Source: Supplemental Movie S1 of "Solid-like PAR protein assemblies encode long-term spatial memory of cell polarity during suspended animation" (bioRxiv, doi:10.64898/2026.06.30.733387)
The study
The authors deprive C. elegans embryos of oxygen with an oxygen-scavenging buffer, which puts them into a reversible arrest, and follow the PAR polarity proteins. In normal one-cell embryos, anterior PARs (including PAR-6 and PAR-3) and posterior PARs (including PAR-2) occupy opposing membrane domains.

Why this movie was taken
It compares one anterior and one posterior PAR protein during the transition into anoxia. Two embryos are shown side by side in greyscale, under the label "Anoxia Entry". Left: PAR-6::GFP; right: GFP::PAR-2. Brighter signal means more of the tagged protein. The written caption says PAR-3::GFP rather than PAR-6::GFP, so the left marker is uncertain. Spinning disk confocal; probably midplane views. The clock gives minutes from anoxia entry, starting at 0; the last stamp is hard to read, probably 842 min. For long anoxia, the methods give frames every 5 min for 3 h, then every 30 min, so playback may not be even in time. No scale bar.

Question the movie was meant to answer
How, if at all, does the distribution of each protein change during oxygen deprivation?

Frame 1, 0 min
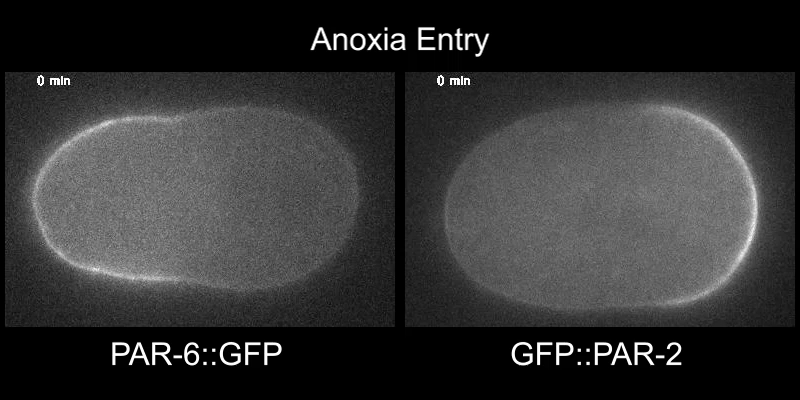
The one-cell worm embryo keeps two opposing sets of PAR proteins on its membrane, and both embryos here begin with that polarity already established. The anterior marker (PAR-6 by label, PAR-3 by caption) lines the anterior half and fades near mid-cell, while in the other embryo PAR-2 forms a cap around the posterior pole. Each embryo reports only one protein, so their complementarity is inferred across two cells. Both proteins also have a diffuse cytoplasmic pool.

From other work, actomyosin flow carries anterior PARs forward as PAR-2 loads behind them. The kinase PKC-3, partner of PAR-6, then drives PAR-2 off the anterior membrane, and posterior PAR-1 excludes PAR-3. PAR molecules exchange between membrane and cytoplasm, so the boundary is actively maintained and depends on phosphorylation and hence ATP.

The anterior-marked embryo is indented on both sides where its domain ends, probably a pseudocleavage furrow from a still contractile cortex; the PAR-2 embryo is smooth, so the two may be at slightly different cell-cycle stages.

Oxygen loss should lower ATP, starving kinases and myosin. The test is whether each domain then holds, spreads or leaves the membrane, and whether the two sides respond alike.

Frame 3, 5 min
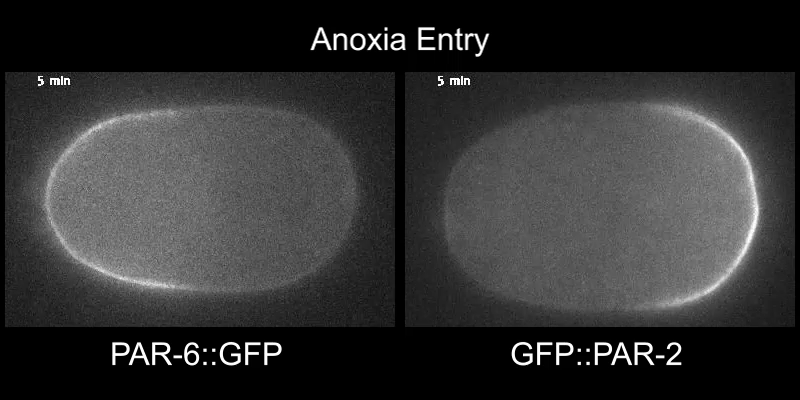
The PAR-2 embryo strengthens its posterior cap while the anterior-marked embryo relaxes its cortex and keeps its polarity. PAR-2's contrast over the cytoplasm rises by about a fifth at the posterior pole and more on the adjoining flanks, as the signal inside the anterior half falls. That suggests net loading from the cytoplasm onto the posterior membrane, although a small focus change could add to it. The cap's edges stay where they were, so exclusion from the anterior is still working.

In the other embryo the two mid-cell indentations smooth out and the outline becomes a shorter, rounder ellipse, as expected if actomyosin tension at the pseudocleavage furrow has fallen. Anoxia could cause this by starving myosin of ATP, but this furrow also regresses on its own in normal embryos within minutes, so this interval cannot separate the two. The anterior PAR domain still ends near mid-cell, so its boundary does not depend on the furrow.

In other work, PAR-2 appears at the anterior pole within a minute of PKC-3 being inhibited (PMC9391946). Its absence there at 5 min suggests that PKC-3 is still active, probably on residual oxygen or ATP.

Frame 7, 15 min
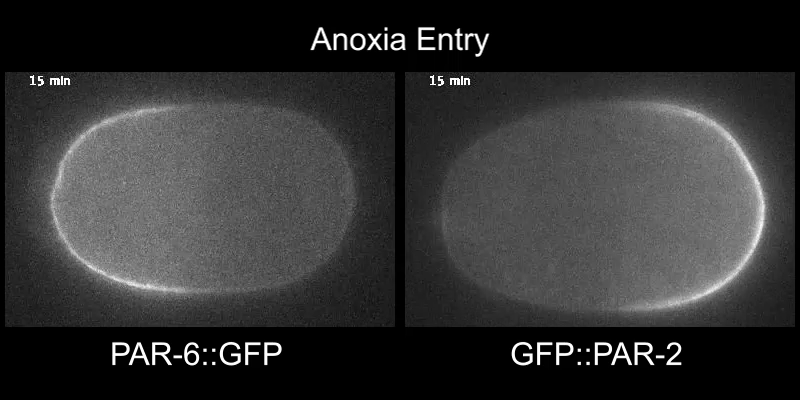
Both embryos are keeping their polarity, and the cell cycle now looks stalled. In normal development a zygote at pseudocleavage usually reaches first cleavage in about 15 min, yet neither cell shows a cleavage furrow. That favours anoxic arrest, although GFP-PAR signal alone cannot give the exact cycle stage.

The anterior PAR still lines the anterior half and stops near mid-cell, with no clear loss from the membrane. PAR-2 still caps the posterior, and its edges may have crept slightly toward mid-cell. The posterior pole has also changed shape, becoming a little more tapered, so this small spread is tentative. If real, it could mean PAR-2 is loading more readily or that PKC-3 is excluding it less strongly.

Both outlines shift slightly, with a shallow dent at the anterior pole of the anterior-marked cell. This probably reflects weak residual cortical tension or passive relaxation, since no organised furrow forms.

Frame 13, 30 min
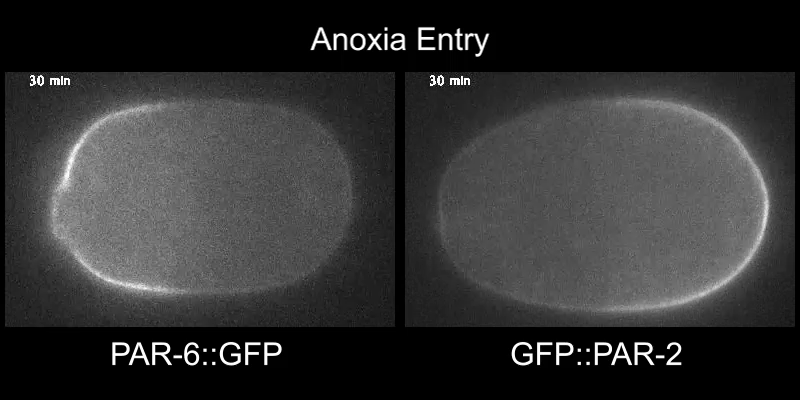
PAR-2 is now losing its tight confinement, while the anterior PAR draws back slightly from mid-cell. Over this quarter hour the PAR-2 front advances from about two-thirds to just over half of the cell length from the anterior pole, with the stronger signal on one flank, and its rim dims around the posterior pole. This supports the tentative spread noted at 15 min. A fixed membrane pool that spreads would thin in this way, as would partial release to the cytoplasm. Probably PKC-3 activity falls with ATP, so PAR-2 is less efficiently excluded.

The anterior PAR's margin recedes by a few percent of cell length on both flanks, and its signal nearest mid-cell weakens while one flank beside the anterior pole brightens. It does not spread into the posterior half. PAR-2's front advances further than this retreat, but single-marker embryos cannot show whether the domains overlap.

At the anterior pole of that embryo, the dent has developed into a small bulge flanked by notches, with weaker PAR signal over it than on the bright flanks. The cortex may be deforming locally, or a polar body may be pressing there. Neither embryo shows a cleavage furrow, consistent with continued arrest.

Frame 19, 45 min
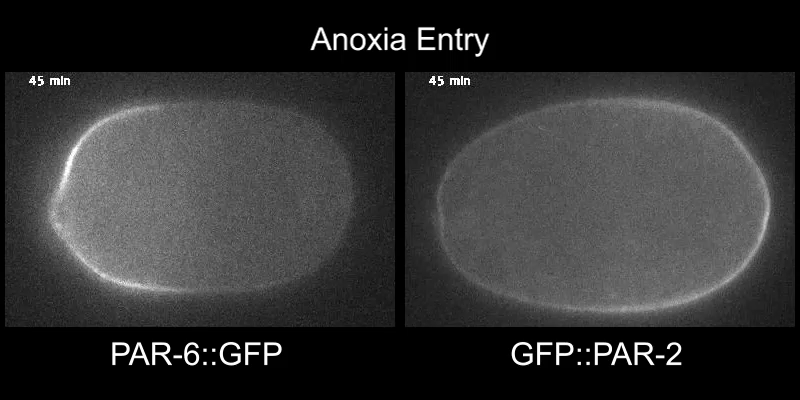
PAR-2 is losing its asymmetry step by step as its sharp posterior cap turns into a weak, nearly continuous rim. Over this quarter hour its contrast at the posterior pole falls by about a third and it extends further along both flanks past mid-cell, while a faint rim at the anterior pole becomes easier to see. The posterior is still several times stronger, so polarity is weakened rather than lost. Signal at the far pole, beyond dimmer flanks, hints that PAR-2 also loads there from the cytoplasm rather than only diffusing forward. Weaker PKC-3 exclusion could allow both.

The anterior PAR changes little, with bright flanks and a margin a little short of mid-cell, so the two sides are responding differently. Its retention probably reflects slowed turnover or stable clustering, and its presence on the membrane may not mean PKC-3 is active: in other work, the PAR-3-dependent clustered assembly holds the kinase inactive (PMC5563072).

The bulge at that embryo's anterior pole merges into a blunt point as its notches smooth out, suggesting slow local shape change without organised contraction.

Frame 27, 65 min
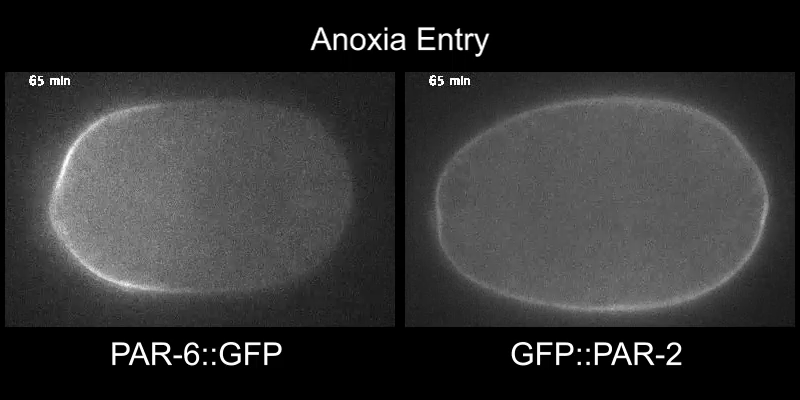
PAR-2 has now lost most of its polarity, and a weak rim runs around nearly the whole cell. Over these 20 minutes its posterior signal fades gradually while the anterior rim roughly doubles, so the posterior pole keeps less than a twofold advantage. Loss at one end with gain at the other is hard to explain by bleaching. It fits PAR-2 redistributing by exchange through the cytoplasm, lateral diffusion or both, probably because PKC-3 no longer clears it from the anterior membrane. PAR-2's membrane binding therefore seems to outlast its exclusion.

The anterior PAR keeps its brightness beside the anterior pole, but its signal nearest mid-cell continues to thin, so the domain's margin slips a little further forward. It is being lost from its edge rather than spreading into the posterior half. Slow mobility or clustering could hold the more anterior pool, while protein at the edge may be less strongly clustered.

That embryo's pointed anterior pole rounds out and its PAR rim becomes more continuous there, consistent with passive relaxation of the cortex.

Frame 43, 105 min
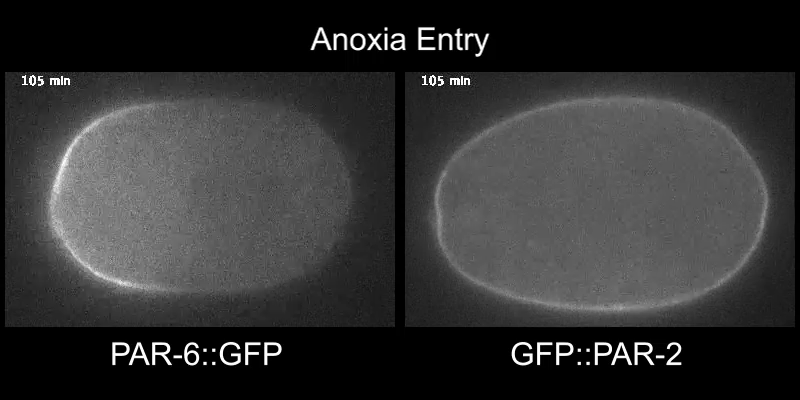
PAR-2 finishes equalising around the membrane and its posterior bias disappears. Over these 40 minutes its rim strengthens at the anterior pole and along the adjoining flanks while the posterior rim fades, so the anterior pole ends slightly stronger than the posterior one. Change is slower than between 30 and 65 min, as expected if redistribution slows once the original gradient has run down. The persistent continuous rim shows that PAR-2 can still associate with the membrane, even if anoxia has disabled its exclusion from the anterior.

The anterior PAR stays anterior, but its domain keeps contracting: the signal near mid-cell is mostly lost, leaving its margin about a third of the way along the cell, and the flanks dim modestly. PAR-3 normally exchanges within seconds, yet its oligomers can hold an asymmetry without posterior inhibition (PMC11383301). If this marker is bound to such oligomers, its confinement could reflect self-reinforcing clusters, slowed turnover or both. The interior is also brighter in the anterior half, perhaps partly from out-of-focus membrane signal.

Both outlines are nearly still and no furrow forms, consistent with a quiet, arrested cortex.

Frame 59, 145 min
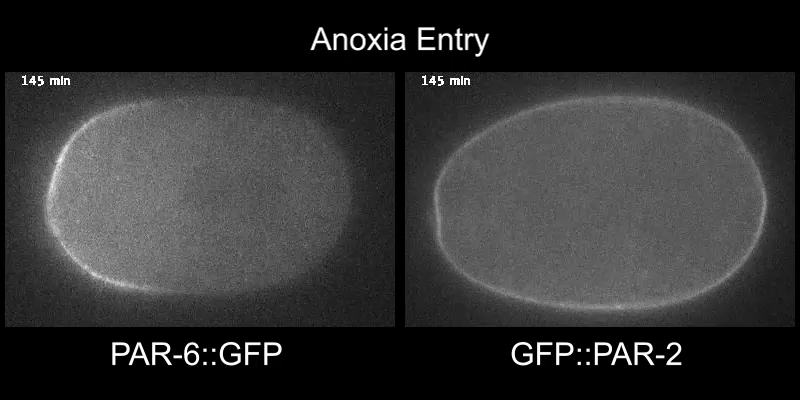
PAR-2 has nearly stopped changing, while the anterior PAR is still slowly leaving the membrane. PAR-2 keeps a thin, continuous rim of similar strength at both poles throughout these 40 minutes, with no return of a posterior cap, so it holds an unpolarised plateau. Whether its molecules still exchange with the cytoplasm cannot be read from a constant distribution.

The anterior PAR stays in the anterior third, but its rim weakens on both flanks, by about a seventh on one and nearly a third on the other. No matching signal appears on the posterior membrane, while the posterior cytoplasm brightens slightly. Slow release into the cytoplasm therefore explains the dimming better than lateral spreading or bleaching. This again favours a poorly mobile or clustered membrane pool, though residual exclusion by PAR-1 is not ruled out.

The PAR-2 embryo's tapered posterior end gradually rounds out, and a shallow dent persists at its anterior pole. These small, slow shape changes, without a furrow, probably reflect passive relaxation of a cortex with little myosin activity.

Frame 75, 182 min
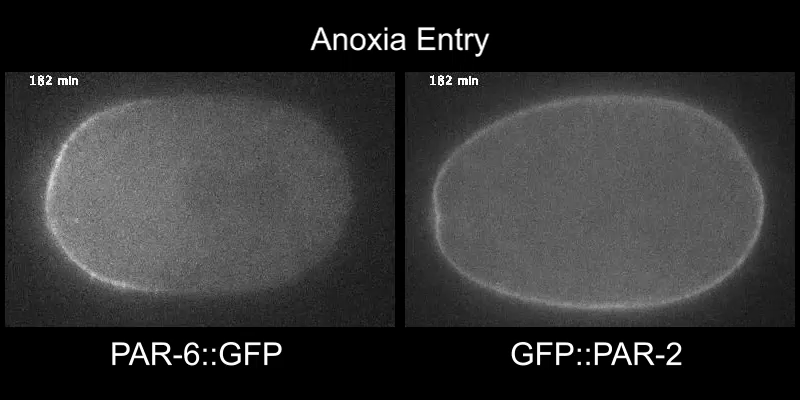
Both embryos stay arrested over these 37 minutes: PAR-2 holds its plateau, while the anterior PAR begins to look grainy. PAR-2 remains a thin, continuous rim of unchanged strength around the whole cell with no posterior cap re-forming. Its loss of polarity is therefore stable here without oxygen, as expected if the exclusion that normally sharpens the domain stays off.

The anterior PAR is still confined to the anterior membrane, but its smooth rim weakens on both flanks, and the posterior membrane gains no visible signal. As it fades, a bright spot on one anterior flank stands out and stays in place. The smooth signal is probably leaving the membrane while protein in stable clusters remains. Faint small spots also lie in the cytoplasm near the anterior pole; they could be aggregates or internalised membrane.

The shallow dent at the PAR-2 embryo's anterior pole persists and neither cell furrows. With so little shape change, the cortex is probably close to mechanically inactive.

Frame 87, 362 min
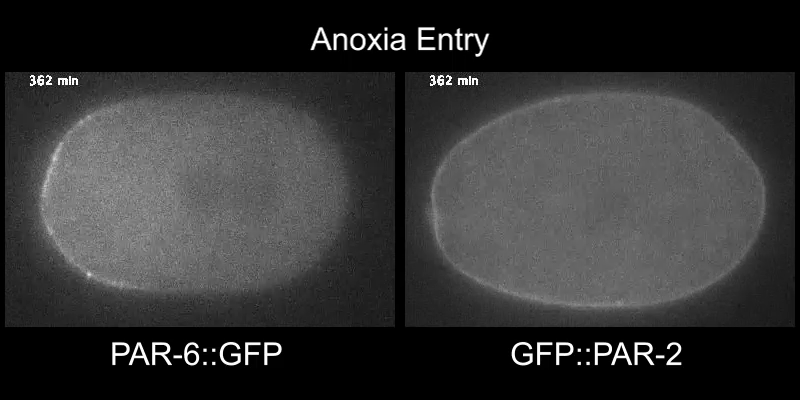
The arrested embryos now slowly lose PAR protein from the membrane into the cytoplasm. The anterior PAR stays anterior, but over these three hours its smooth rim thins into a faint, uneven line with small bright spots. The spot on the anterior flank stays in nearly the same place throughout, which supports a poorly mobile, clustered pool that outlasts the more loosely bound protein.

PAR-2's rim fades too, but unevenly: it is almost gone from the posterior pole while much of it remains at the anterior pole. PAR-2 has thus passed from posterior, through even, to a weak anterior bias, though a tilted or shifted focal plane could exaggerate this. PAR-2 may be bound more durably there, or released sooner at the posterior. Both interiors brighten slightly rather than dim as the rims fade, so release explains the loss better than bleaching.

The anterior-marked cell's interior stays brighter anteriorly, but this difference shrinks as its rim fades. Out-of-focus membrane signal or slow mixing could both account for that. Its dim, paired central areas become clearer, probably pronuclei that exclude the protein. The PAR-2 embryo's anterior dent slowly flattens, as a relaxing cortex would, and neither cell divides.

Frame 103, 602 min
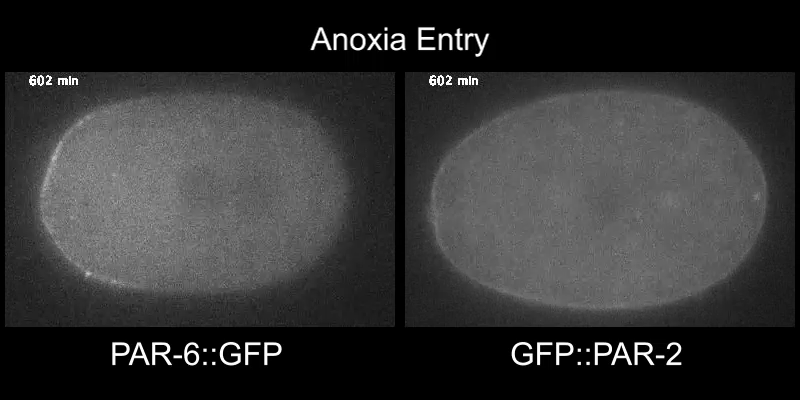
The arrested embryos keep losing PAR protein from the membrane over these four hours, with PAR-2 closest to complete loss. PAR-2's rim fades until it barely stands above the cytoplasm, lasting longest at the anterior pole, so its unpolarised plateau was temporary. The anterior PAR weakens too, but remains as patchy stretches on the anterior membrane. Its bright flank spot has hardly moved, again favouring an immobile, clustered pool.

As the rim disappears, two hazy PAR-2 patches form in the cytoplasm on opposite sides of a dim central area, along the long axis. The posterior one is detectable from about 390 min and strengthens in place, while the anterior one is fainter. Their arrangement would fit paired centrosomes beside a prophase nucleus or a spindle, but that needs a marker. Anoxic embryos lose astral microtubules progressively (PMC1343549), so PAR-2 need not be on asters.

A small spot also settles near the posterior pole of the PAR-2 embryo, and a cytoplasmic spot in the anterior of the other cell holds its place, suggesting little streaming. They could be protein aggregates or internalised membrane.

The paired dim areas persist in the anterior-marked cell, consistent with arrest before division.

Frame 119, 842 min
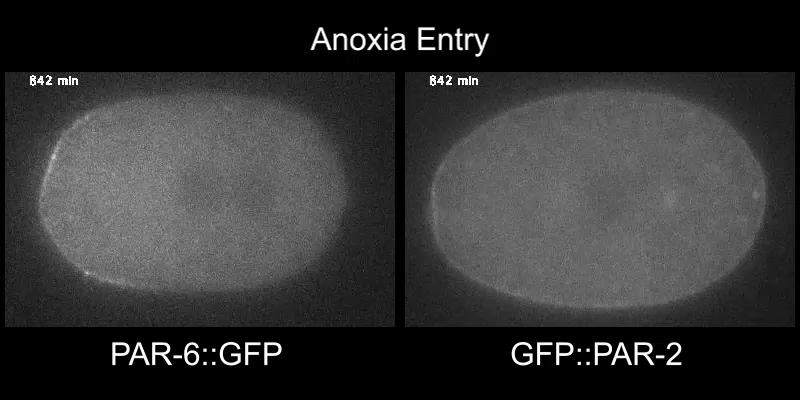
The arrested embryos have almost stopped changing, and the earlier loss of PAR protein from the membrane has slowed greatly over these four hours. The anterior PAR still marks only the anterior membrane, as the same uneven stretches. Its flank spot stays nearly in place but dims by about half late in the interval, so even this pool shrinks or drifts out of focus. After about 14 hours this protein has not spread posteriorly, again supporting a poorly mobile, clustered pool. PAR-2 keeps only a trace of rim, clearest at the anterior pole, with no posterior cap re-forming.

The anterior cytoplasmic spot is intermittently faint but keeps its position, and the spot near PAR-2's posterior pole persists, so the cytoplasm is nearly still. The hazy PAR-2 patch posterior to the dim central area stays put and becomes a little more distinct, with a fainter partner anterior to it. Their stable, paired arrangement still fits centrosome regions flanking a nucleus or spindle, though unlabelled aggregates remain possible.

Neither cell divides, and the dim, probably pronuclear areas stay put. Whether polarity can recover requires returning oxygen.

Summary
The one-cell worm embryo normally keeps anterior and posterior PARs apart by mutual exclusion, which needs kinase activity and therefore ATP. At 0 min both embryos are polarised: the anterior PAR (PAR-6 by label, PAR-3 by caption) lines the anterior half, and PAR-2 caps the posterior. By 5 min the anterior-marked cell's mid-cell indentations have relaxed and PAR-2's cap has strengthened. No cleavage furrow appears in either cell afterwards, consistent with arrest.

PAR-2 then loses confinement. Its cap lengthens by 30 min, becomes a nearly continuous rim by 45–65 min, and has no posterior bias by 105 min. Probably falling ATP weakens PKC-3, so PAR-2 is no longer kept off the anterior membrane. The rim holds to about 240 min, then fades, first at the posterior pole, and is barely visible by 602 min.

The anterior PAR never visibly spreads. Its margin draws back from just short of mid-cell to about a third of the cell length by 105 min. Its smooth rim then fades, leaving small spots and anterior stretches to 842 min, probably a poorly mobile pool.

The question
The two proteins respond differently. PAR-2 leaves its posterior domain, spreads around the whole membrane (30–105 min), holds a plateau, then is largely lost, lasting longest at the anterior pole (302–602 min). The anterior PAR stays anterior throughout, with a contracting domain (15–105 min) that becomes weak and patchy (145–602 min). The frames at 0, 30, 105, 362 and 842 min show this best.

The movie answers clearly how these distributions change, but only partly why. Total signal in each view stays within a few percent while the rims fade and the interiors brighten, so release into the cytoplasm explains the loss better than bleaching. The movie shows one embryo per marker, with no oxygenated control, ATP or kinase readout. PKC-3 loss alone may not be enough: with only that kinase inhibited, PAR-6 loses its asymmetry while PAR-3 still polarises, more weakly (PMC5563072). The anterior protein's identity therefore matters, and is uncertain here. Overlap cannot be judged across separate cells, but a companion movie carrying both PAR-6 and PAR-2 shows PAR-2 spreading over a retained anterior PAR-6 domain.

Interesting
1. Anterior PAR spots persist on the membrane as the smooth signal fades; one flank spot hardly moves for about ten hours before dimming. They could be stable clusters. A companion surface view of PAR-3 supports this: its clusters enlarge and become nearly fixed over the first one to two hours of anoxia. Persistence is fairly certain, and clustering likely. Photobleaching recovery and oligomerisation-defective PAR-3 would test whether clusters hold the domain.

2. PAR-2 ends with a weak bias opposite to its original one, its rim surviving longest at the anterior pole (302–602 min). The anterior membrane may bind it more durably, or posterior release may be faster. Moderately sure of the pattern, since tilt or focus could add to it, and unsure of its cause. Confocal stacks of several embryos, with a membrane marker and both PARs, would help.

3. Two hazy PAR-2 patches flank a dim central area from about 390 min, the posterior one stronger. They could mark centrosomes, as microtubules can bind PAR-2 (PMC4154684). However, anoxia progressively depolymerises astral microtubules (PMC1343549), so PAR-2 might instead sit on centrosome material or in aggregates. Sure of the paired pattern, low confidence in identity. Imaging PAR-2 with gamma-tubulin, tubulin and histone markers would distinguish these.

